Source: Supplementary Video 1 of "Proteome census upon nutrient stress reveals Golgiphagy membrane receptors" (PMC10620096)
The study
The authors use proteomics, gene editing and imaging in cultured human cells to ask which proteins and organelles are degraded by macroautophagy during nutrient stress, and how they are selected.

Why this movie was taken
It is the live-cell part of a set of experiments on YIPF4, a Golgi membrane protein with five transmembrane segments, in starved cells. HEK293 cells carry mNEON fused to the N terminus of endogenous YIPF4 (green) and also express mCherry–LC3B, an ATG8-family protein used to mark autophagic structures (called red in the caption, shown as magenta in the frames). Cells were moved to EBSS starvation medium and imaged 2 h later; the main text says bafilomycin A1, which blocks lysosomal degradation, was also present, but the caption and methods mention only EBSS. Single panel; each frame is a single confocal slice (spinning disc, 100× objective). Frame interval, total duration and scale are not given, and no clock or scale bar is visible in the two frames checked. The file has many repeated frames.

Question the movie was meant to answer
Where are the YIPF4 and LC3B signals in starved cells, and how do they behave relative to each other over time?

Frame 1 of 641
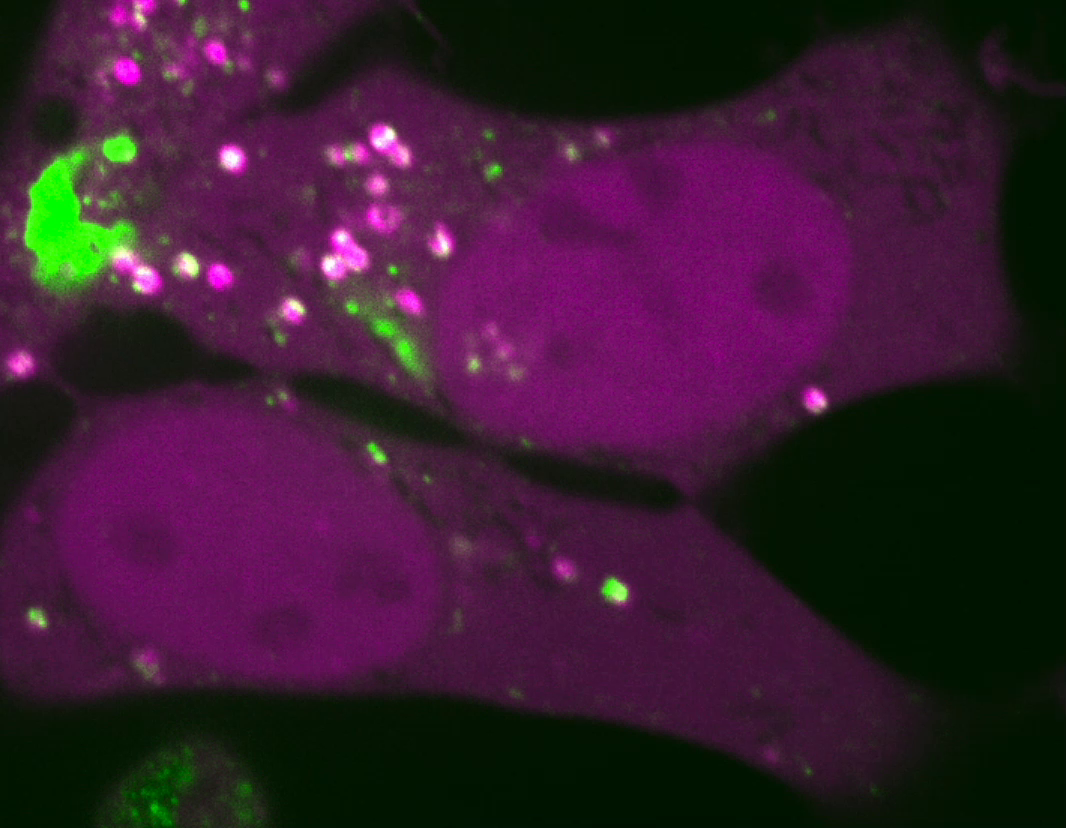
Two hours into amino acid and serum starvation, these cells already hold many autophagic structures, and many of those contain YIPF4. YIPF4 spans the Golgi membrane five times and normally travels with that membrane. Starvation drives cells to build autophagosomes: LC3B is lipidated onto a growing double membrane, which encloses cargo and then fuses with lysosomes. The movie asks whether Golgi-derived YIPF4 joins these structures and stays with them.

Most YIPF4 sits in a dense, lobed mass, probably the Golgi, with a smaller elongated piece beside the upper nucleus that may be another cisternal stretch cut by this slice. Diffuse LC3B fills cytosol and nucleus but is weaker in nucleoli, as expected for the unlipidated pool. Between the Golgi mass and the upper nucleus, bright LC3B bodies cluster, and many carry YIPF4 as a core or off-centre patch; others show little YIPF4, and some small YIPF4 vesicles lack obvious LC3B. The lower cell has far fewer in this plane.

Overlap suggests capture but cannot by itself separate enclosed cargo from a docked vesicle. If bafilomycin was present, blocked degradation would help these bodies accumulate and preserve mNEON, so their number need not reflect formation rate.

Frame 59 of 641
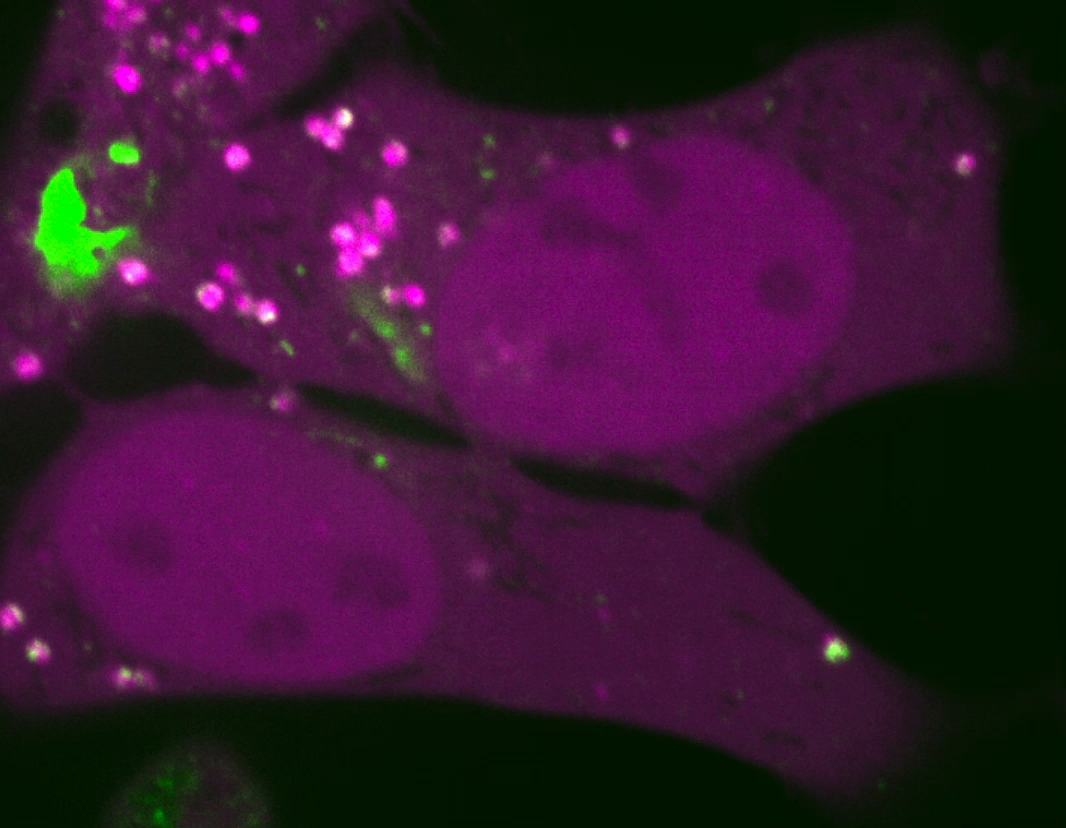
The autophagic bodies change places, and at least one appears to carry YIPF4 with it. The interval samples only three moments, each held and then replaced in one step, so positions are seen but paths are not. In the lower cell, what is probably one YIPF4-rich, LC3B-positive body shifts from the mid-cytoplasm to the cell margin, by about one-sixth and then two-fifths of the nucleus's length. Both signals being present at all three positions favours stable association over chance overlap, though a docked vesicle could also co-travel. Microtubule motors could move it, but neither tracks nor real times are available. Bodies between the Golgi mass and the upper nucleus mostly regroup locally.

Many bodies now show less YIPF4. The neighbouring rounded cell, which shows few LC3B bodies, loses about half its YIPF4 signal too, so bleaching or focal drift could explain much of this. An isolated body near the Golgi mass loses most YIPF4 in the first step and regains a little in the second, which degradation alone would not do. The elongated YIPF4 piece brightens and then fades, consistent with a Golgi stretch crossing the slice rather than being consumed.

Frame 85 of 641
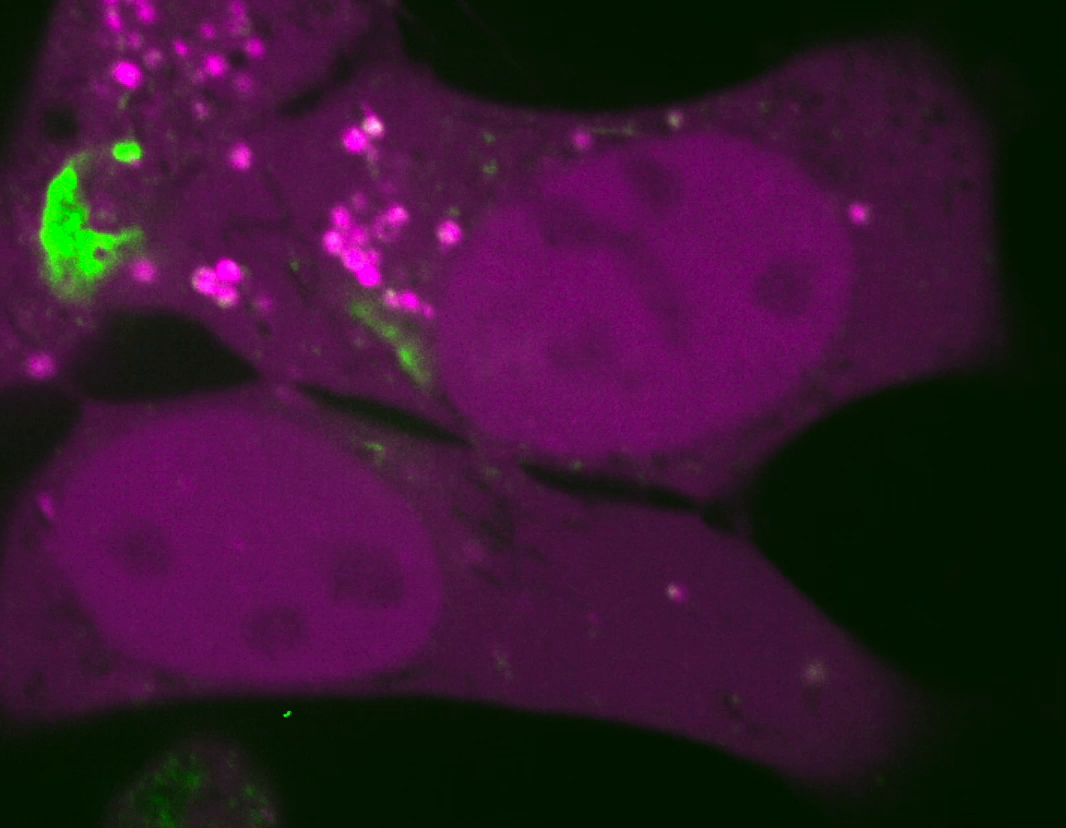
The autophagic bodies rearrange and gather in one step without visibly merging. Beneath the Golgi mass, loosely strung bodies have packed into a tight group with separate outlines, consistent with tethering or shared transport tracks, though fusion cannot be judged at this resolution. Near the far margin of the upper cell, one LC3B body is gone and another lies at the nuclear edge. Inward transport of one body would fit, but the two positions are far apart and could be different bodies. The lower cell's YIPF4-positive bodies beside its nucleus are no longer visible; both markers go together, so they probably left the plane and their absence is not evidence of degradation.

YIPF4 has weakened further inside several bodies, more than in the neighbouring rounded cell, which loses only about a tenth. Lysosomal quenching or turnover could add to this, but the body touching the Golgi mass loses LC3B as well, as expected if it moves out of focus. The Golgi mass has also dimmed and now shows internal gaps. The elongated YIPF4 piece persists, supporting a Golgi stretch rather than captured cargo.

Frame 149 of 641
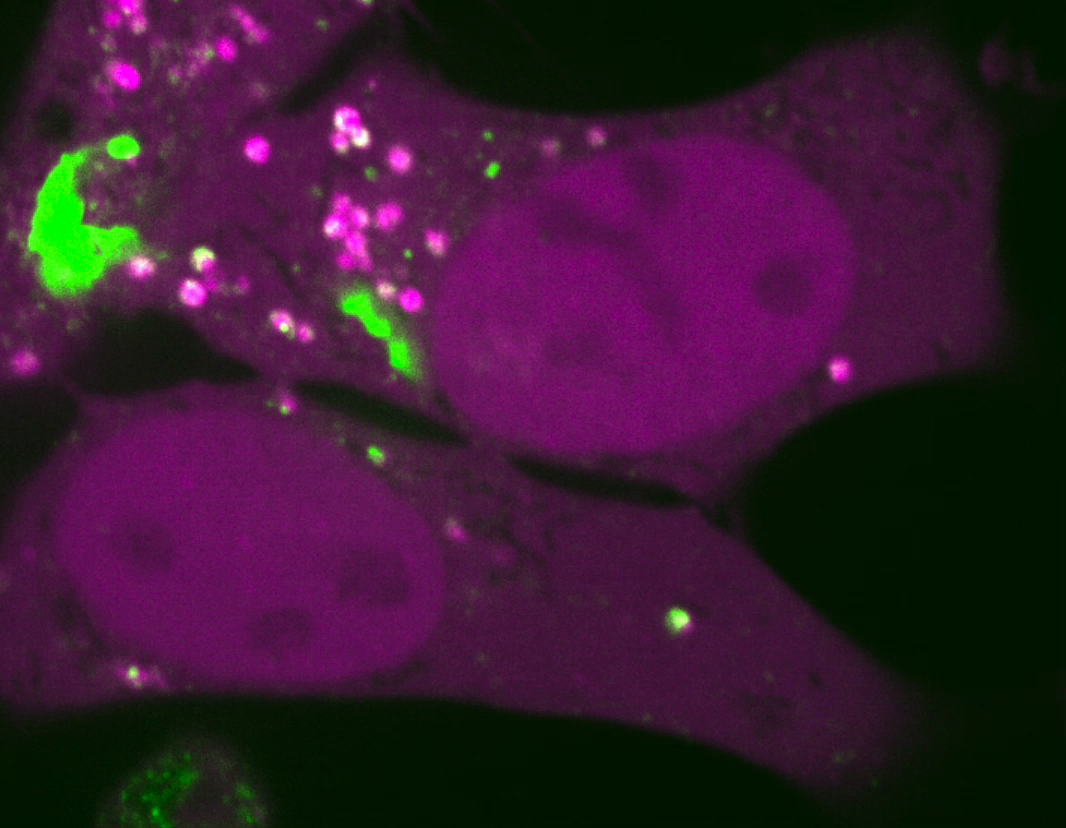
The sudden return of YIPF4 here is not a biological recovery, but the recording starting again. The cells stay unchanged at first, then in a single step they return to their opening arrangement: the Golgi mass, the captured YIPF4 and the bodies beside the lower nucleus brighten or reappear together. Synthesis, Golgi traffic or autophagosome formation would not do this at once. The first jump of the sequence follows, so it adds no independent support. Nor does the recovery rule out bleaching.

After that jump, the lower cell's YIPF4-rich body again lies nearer the cell margin, with LC3B most obvious along its edge and YIPF4 filling most of it. Very bright YIPF4 darkens the LC3B signal in this display, so whether LC3B surrounds, caps or fills the body cannot be read. The upper cell's LC3B body again lies slightly further along its far margin. The elongated YIPF4 piece brightens as its neighbours regroup, still favouring a Golgi stretch entering the plane.

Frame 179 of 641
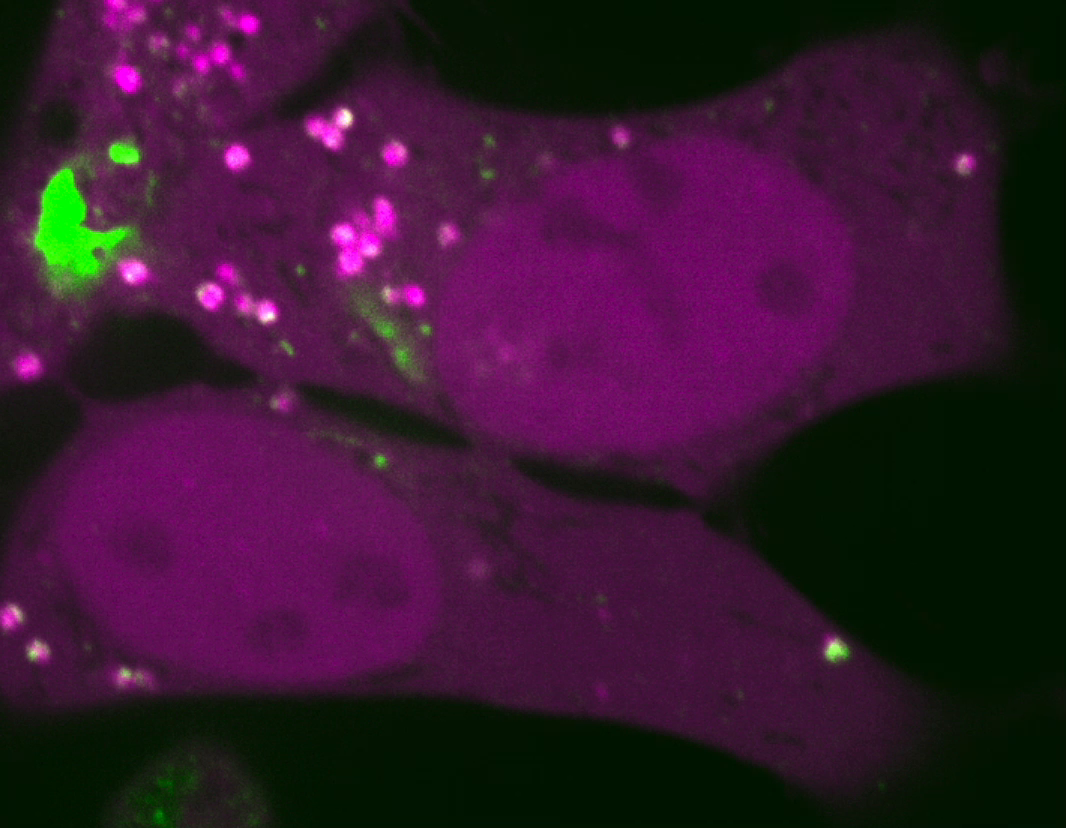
The autophagic bodies keep carrying YIPF4 as they move. The lower cell's body reaches the cell edge with YIPF4 and LC3B still paired. Both signals sharing this shift fits captured Golgi membrane, but it matches one described earlier, so it is the same event replayed, not a second example. YIPF4 is so bright in this body that it partly hides LC3B, so the one-sided LC3B need not be its true arrangement.

The bodies differ in cargo. In the small cluster above the main group, one keeps strong YIPF4 while its neighbours are mostly LC3B. An isolated body moving toward the Golgi mass is mostly LC3B but regains a faint YIPF4 core, while the Golgi mass and the neighbouring rounded cell dim. Rotation or a shift through the slice explains that better than steady quenching.

The elongated YIPF4 piece fades to a faint streak, yet nearby bodies gain no obvious YIPF4, which favours it leaving the plane over being engulfed. A thin YIPF4 strand and small puncta lacking clear LC3B, beside the lower nucleus, are probably Golgi-derived carriers outside autophagic membranes.

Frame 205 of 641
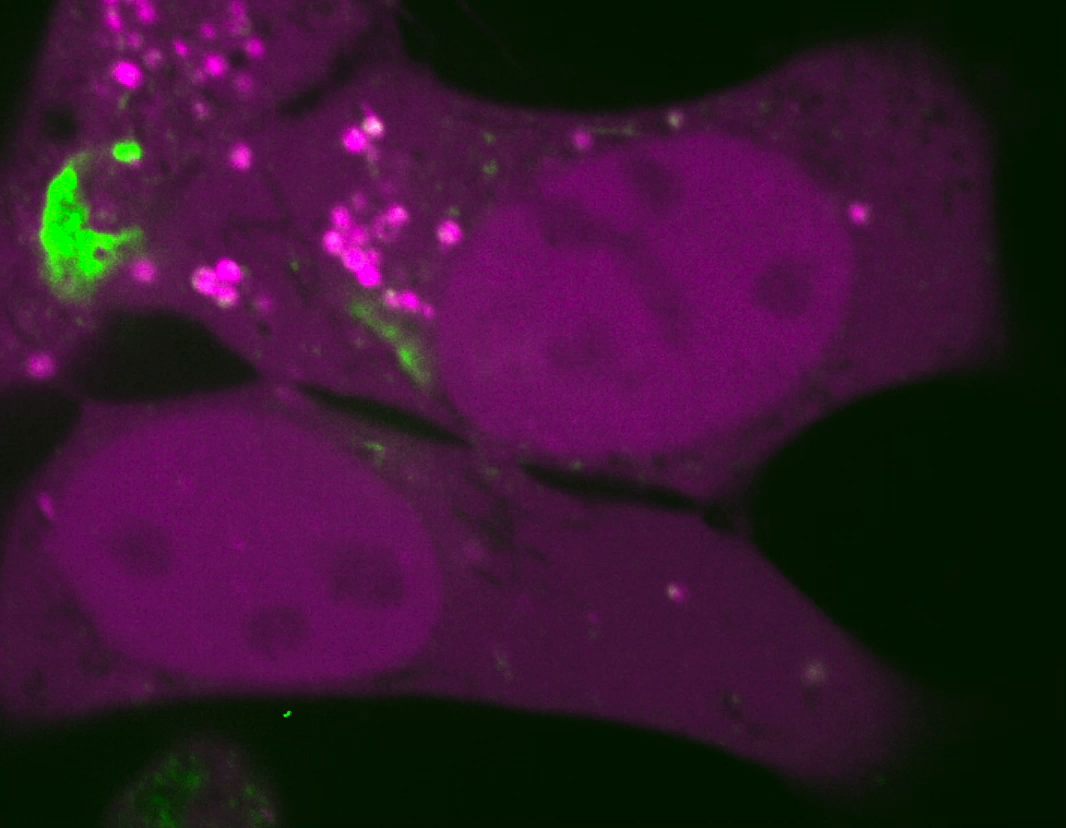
The autophagic bodies regroup again, but this is the replayed stretch already described, not new evidence. The bodies beneath the Golgi mass pack together with separate outlines, an LC3B body lies at the upper cell's nuclear edge instead of its far margin, and the bodies beside the lower nucleus are lost from view.

The body touching the Golgi mass loses LC3B as well as YIPF4, so movement out of focus could explain much of its dimming. What is probably the lower cell's edge body also fades in both signals, which argues against selective YIPF4 loss there. Among the tightly packed bodies LC3B stays bright while YIPF4 is weaker than in the bodies seen there before. Quenching, turnover or mNEON bleaching remain possible, but members may have swapped, and very bright LC3B darkens weak YIPF4 in this display.

A thin YIPF4 strand above the upper nucleus lies near one LC3B body; it is probably a Golgi-derived tubule, but the frames do not show it being captured.

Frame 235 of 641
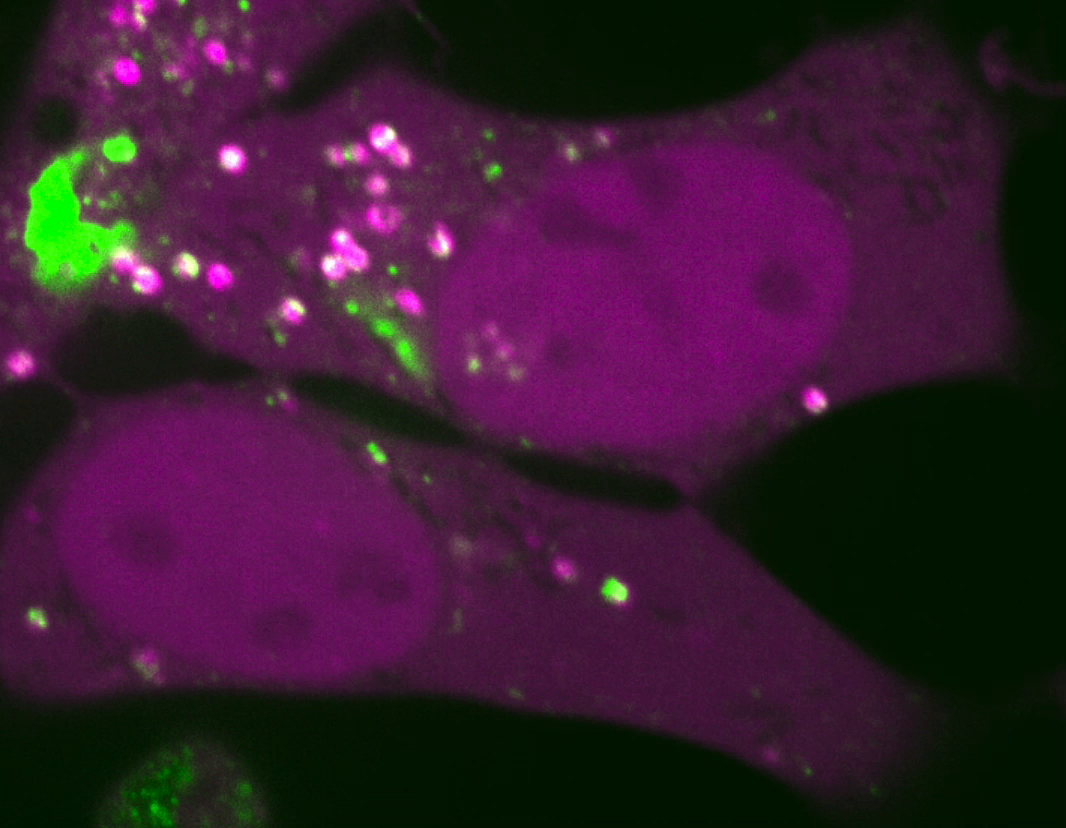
The cells show no new response here. They stay still for most of the interval, then in one step YIPF4 brightens everywhere and the bodies jump to their opening arrangement, so the recording has restarted again.

The jump does set the two ends of the recording side by side. By the end, YIPF4 has dimmed in the Golgi mass and the autophagic bodies, and the neighbouring rounded cell has lost more than half of its signal, while diffuse LC3B in the nuclei falls by less than a tenth. Such general loss fits mNEON bleaching better than autophagic turnover alone. The small bodies overlying the upper nucleus are present at the start but not at the end, and the dark cytoplasmic texture near that cell's far margin is much clearer at the start, so focus or cell height probably shifted too.

At the start, YIPF4 fills distinct patches within many LC3B bodies, and small YIPF4 puncta, probably Golgi-derived carriers, surround the Golgi mass without clear LC3B. Selective degradation of the captured YIPF4 is not established by its later dimming.

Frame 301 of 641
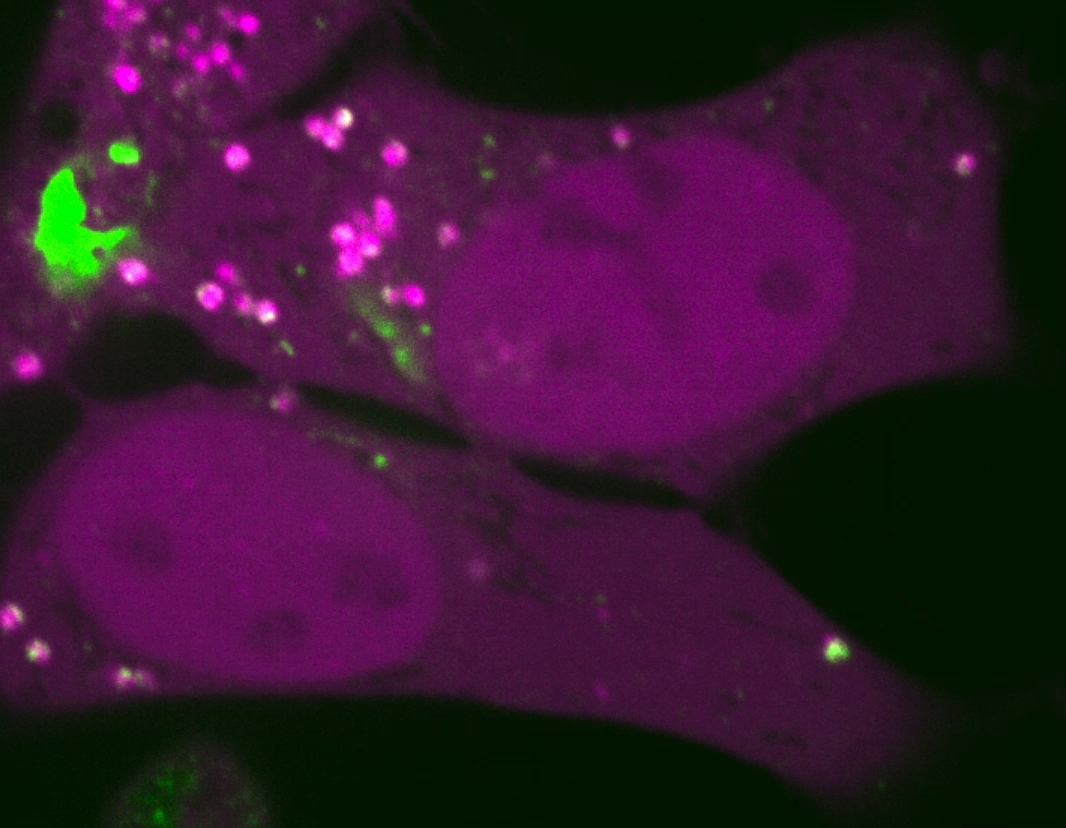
Autophagic bodies again carry YIPF4 through the cytoplasm, most clearly the lower cell's body, which reaches the cell edge with YIPF4 and LC3B still paired. This is the same stretch replayed, so it adds no independent example, and the cells advance only in single jumps between repeated images.

The replay does sharpen one comparison. The isolated body near the Golgi mass loses most of its YIPF4 in the first jump while its LC3B stays bright. The neighbouring rounded cell falls by only about a fifth, and the saturated Golgi mass could hide a similar loss. mNEON bleaching alone fits that poorly. In the second jump, however, the isolated body regains some YIPF4 while the rounded cell dims by more than a third. Degradation would not reverse, and re-neutralisation would be needed to undo acid quenching, so a YIPF4 core turning or shifting through the slice fits better, if this is one body. The lower cell's edge body remains YIPF4-rich, so any loss is not synchronous.

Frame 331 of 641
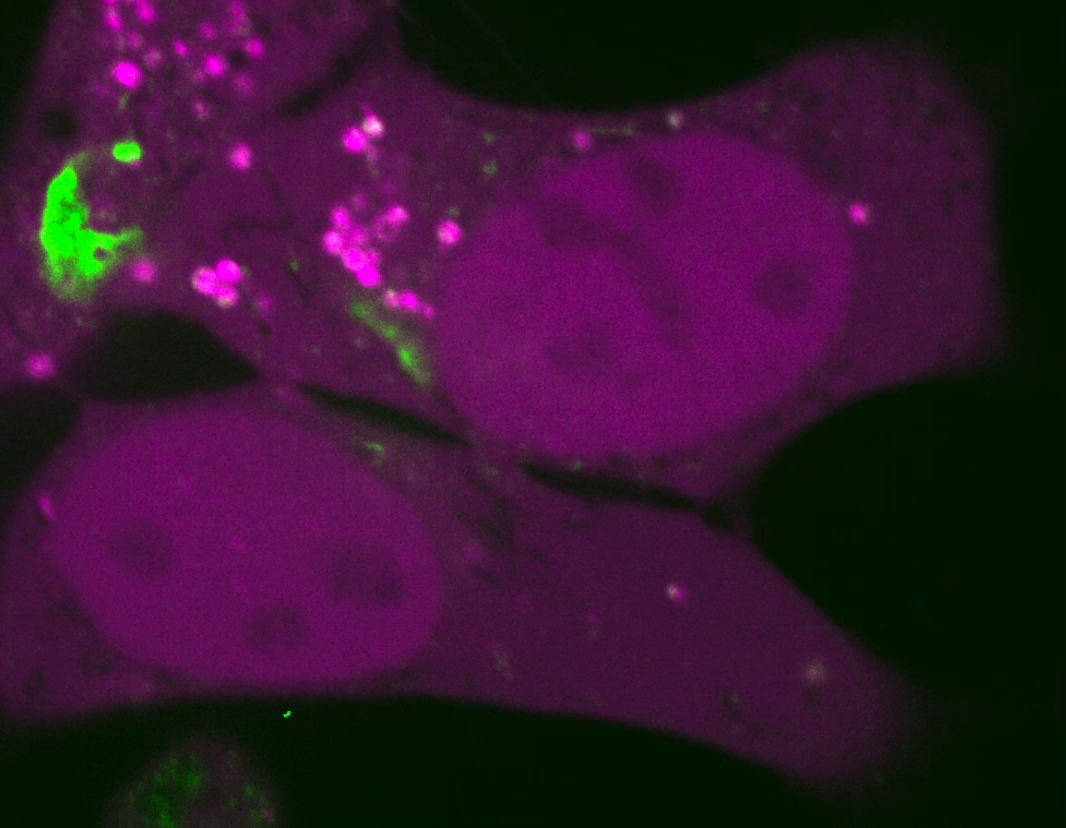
The autophagic bodies rearrange again, in the stretch already replayed, but several of the losses now look like one change in the plane through the cells. In a single step, the bodies beside the lower nucleus and the last haze of those over the upper nucleus vanish together, and the fine cytoplasmic texture near the upper cell's far margin weakens. Starvation-driven degradation would be unlikely to remove them all at once.

Meanwhile, a body at the edge of the upper nucleus gains LC3B signal, probably by entering focus. The lower cell's edge body may have blurred in place, or moved inward to become the newly visible YIPF4- and LC3B-positive body; its identity is uncertain.

In the trio packed beneath the Golgi mass, one body keeps a YIPF4 patch while its neighbours are mostly LC3B, so cargo signal remains uneven even within one cluster.

